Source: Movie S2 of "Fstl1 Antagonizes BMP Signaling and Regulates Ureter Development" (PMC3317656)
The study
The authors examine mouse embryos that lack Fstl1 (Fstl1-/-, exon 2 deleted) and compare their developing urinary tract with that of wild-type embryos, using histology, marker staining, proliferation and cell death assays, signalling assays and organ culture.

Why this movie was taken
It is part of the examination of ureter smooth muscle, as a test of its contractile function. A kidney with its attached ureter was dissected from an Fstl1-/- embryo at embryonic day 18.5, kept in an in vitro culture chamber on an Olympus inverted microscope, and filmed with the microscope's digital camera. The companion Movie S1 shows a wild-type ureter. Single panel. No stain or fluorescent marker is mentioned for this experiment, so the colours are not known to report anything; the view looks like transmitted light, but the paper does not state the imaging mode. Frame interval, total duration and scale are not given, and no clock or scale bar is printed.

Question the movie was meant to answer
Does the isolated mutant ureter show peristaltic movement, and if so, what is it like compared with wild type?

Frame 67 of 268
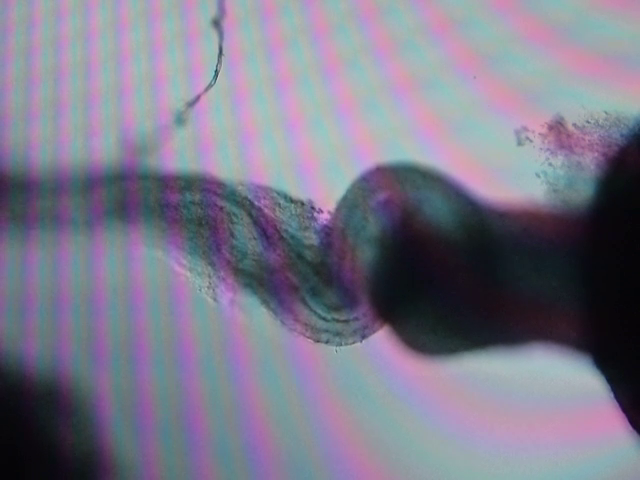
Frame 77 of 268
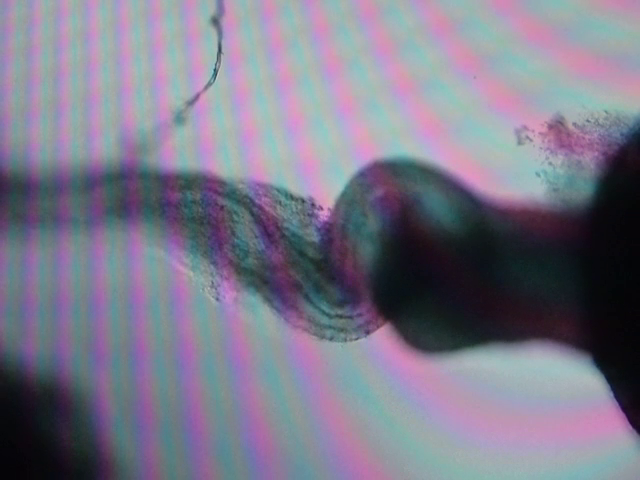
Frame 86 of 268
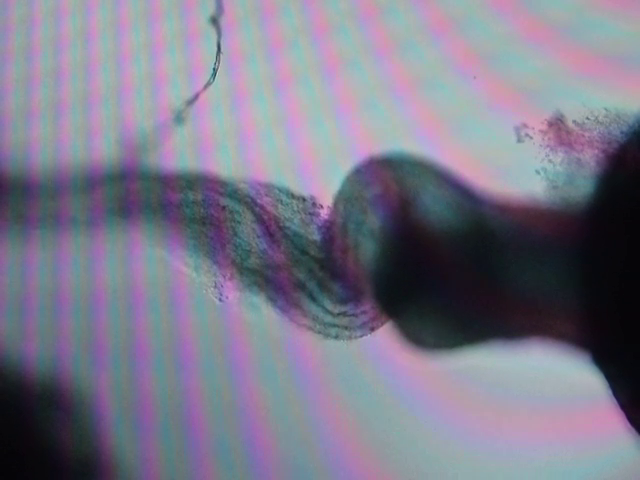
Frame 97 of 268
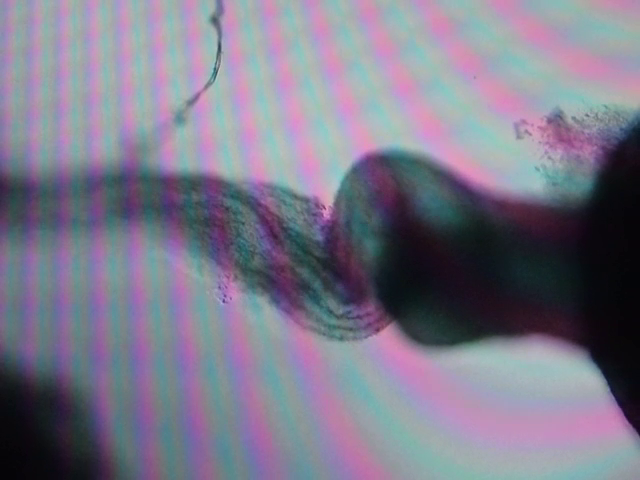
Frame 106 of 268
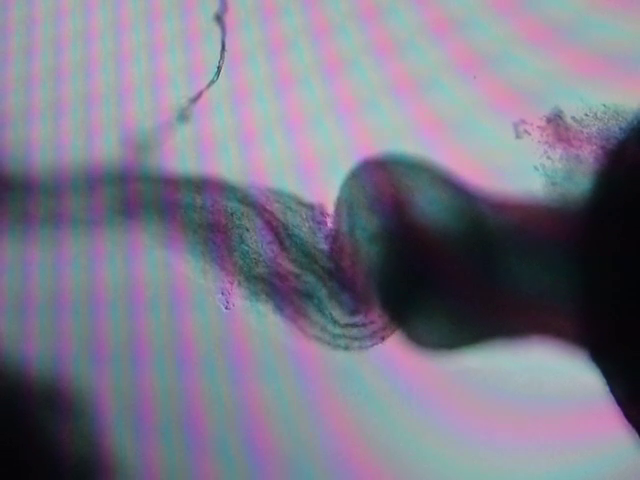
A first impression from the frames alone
Contraction tightens the existing fold, which may act as a dynamic kink. Frames: while the opaque segment beside the kidney is squeezed, the loop stands taller and the lower bend is drawn toward the kidney. By frames 106-142 the bend has slid behind the loop, and the notch between them is a narrow cleft. The fold reopens slowly after the segment has relaxed (frames 184-268). Established: a peristaltic wave should move fluid through an open path ahead of it. Inference: in a tortuous ureter, the axial pull of the contraction could close the bend just as a bolus arrives, giving functional obstruction without weak muscle or a fixed stenosis. The lumen and fluid are not visible, so obstruction is a hypothesis.

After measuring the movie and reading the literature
A contracting mutant ureter tightens its own fold
In the one contraction filmed in one kinked mutant mouse ureter, the existing fold became about 20 degrees sharper and then slowly reopened, but the movie cannot show whether this blocks urine.

The mutant ureter leaves the kidney as a wide opaque segment, arches into a loop, turns at a lower bend and continues as a thinner limb. One contraction is filmed in one ureter, so everything below is 1 of 1 event. The tests that would decide obstruction (lumen width, dye or bead transit during contraction, a straightened control) cannot be run on these pixels.

The fold does tighten. Bend tissue moves up to 23 px while debris and kidney edge stay within 0.2 px. The notch angle sharpens from about 102° to 80°, stable over most outline settings, and the loop edge and notch debris approach to about 0.68 of their starting distance. Reopening is slow and incomplete: about 89° at the last frame.

The segment beside the kidney starts to narrow by about frame 49, is narrowest (about 8% on average) near frame 85, is still at 0.93 at frame 109, and has recovered by about 170. Until about frame 76 the main movement is a lift of the whole coil: the loop stands higher in the image, but not higher above the bend. Then the bend slides toward the kidney and about 17 of 22 degrees of sharpening develop by frame 112, with the segment still well narrowed. The fold is sharpest at 127-160, during relaxation. The first reader's timing is thus largely right.

The proposed cause fits less well. The loop, which lies between the squeezed segment and the bend, moves away from the kidney while the bend moves toward it, so a simple axial pull through the loop is not what is seen. Passive rearrangement of a slack coil, perhaps aided by the wave or fluid arriving at the bend, is my preferred inference. Depth rotation probably exaggerates the angle.

Obstruction is untested. Lumen readings from internal stripes were unreliable; outer limb width barely changes. The wild-type movie moves as far, but has only a gentle bend changing about 3 degrees, so it is no matched control.

The paper says mutant contraction seemed normal. It shows the ureter bent by E16.0 and dye passing from pelvis to bladder at E18.5, excluding complete but not momentary blockage. A very narrow distal ureter and missing subepithelial cells are its proposed contributors.

Kinking of dilated ureters is established clinical knowledge; functional obstruction in a mouse mutant is known through failed peristalsis (PMC5894946). What remains new is a measurement of one fold through one contraction: real, modest, with untested function.

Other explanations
Probabilities overlap; mechanisms 2-4 can act together with the best explanation.

1. DYNAMIC KINK IMPEDING THE BOLUS (about 10%). Tests needed: lumen width, dye or bead transit during a contraction, straightened control; none can be run. For: about 17 of 22 degrees of sharpening occur while the proximal segment is still near its narrowest, when a bolus could arrive. Against: the loop lying between the squeezed segment and bend moves away from the kidney, so a simple axial pull transmitted through it is not what is seen; outer limb width is nearly constant (+2% to -1.4%, flow tracking); dye from the pelvis reaches the bladder at E18.5 (Fig. 2D), excluding complete but not momentary blockage; the extremely narrow distal ureter is an alternative obstruction.

2. THE WAVE OR FLUID REACHING BEND AND LIMB (about 35%). For: internal stripes change at frames 100-124; the fold stays sharp during proximal relaxation; rat ureter muscle is mainly longitudinal (PMC3897663). Against: limb distances lengthen by about 5-9% rather than shorten late, and no wall constriction is resolved.

3. DEPTH ROTATION exaggerating the angle (about 40% contribution). For: overlap and changed stripe appearance. Against: bend tissue moves about 20 px in plane.

4. DISSECTION GEOMETRY setting the amplitude (about 60%). No control. Wild-type tissue moves away from the kidney, the mutant bend toward it; mounting could explain this.

5. STAGE OR FOCUS ARTEFACT for the whole effect (under 5%).

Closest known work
Nearest: PMC3317656 (source, opened): same movie, bent hydroureter and dye passage; left as new is only the measured sharpening and reopening of one fold in one contraction.
PMC5894946 (Clmp mutant, opened): functional ureter obstruction with ink passage and movies, by failed peristalsis, not by a fold.
PMC3897663 (rat ureter, opened): mainly longitudinal muscle, predicting local shortening; no folded ureter.
PMC2684407 (ureteric valve, opened): obstructive persistence of fetal ureteric folds; static.
PMC5474281 (curved ureter flow models, opened): shape affects flow; no moving kink.
PMC6900140 (TGF-beta ureter explants, opened): dysmorphic explants and altered peristalsis; no dynamic fold in passages returned.
PMC5763728 (abstract only): human ureter kinked by the vas deferens.
That kinks in a dilated tortuous ureter can obstruct is established clinical knowledge. I found no measured fold angle through a contraction in a mutant embryonic ureter; 9 searches of open titles and abstracts only.

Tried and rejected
My first draft said most folding accompanied proximal relaxation; rechecking checks showed that most of it (about 17 of 22 degrees, and 19 of 23 px of bend shift) happens by frame 109-112 with the segment still near its narrowest, so that claim was dropped. First width script gave jumping distal traces from fringes. Threshold edges in a check merged bend and loop at x=360-420. Cleft width after frame 100 jumps with notch identity. Co-moving kymographs jump near frames 95-110, so lumen width was not read from them. distL-debL of 1.5 and distU-limbU, which never returns (1.17-1.18 at the end), were rejected as likely pinned to fringes in blurred tissue. Stabilised crops at frames 97 and 109 used a wrong edge. Wave velocity was not measured: no interval and one contraction.

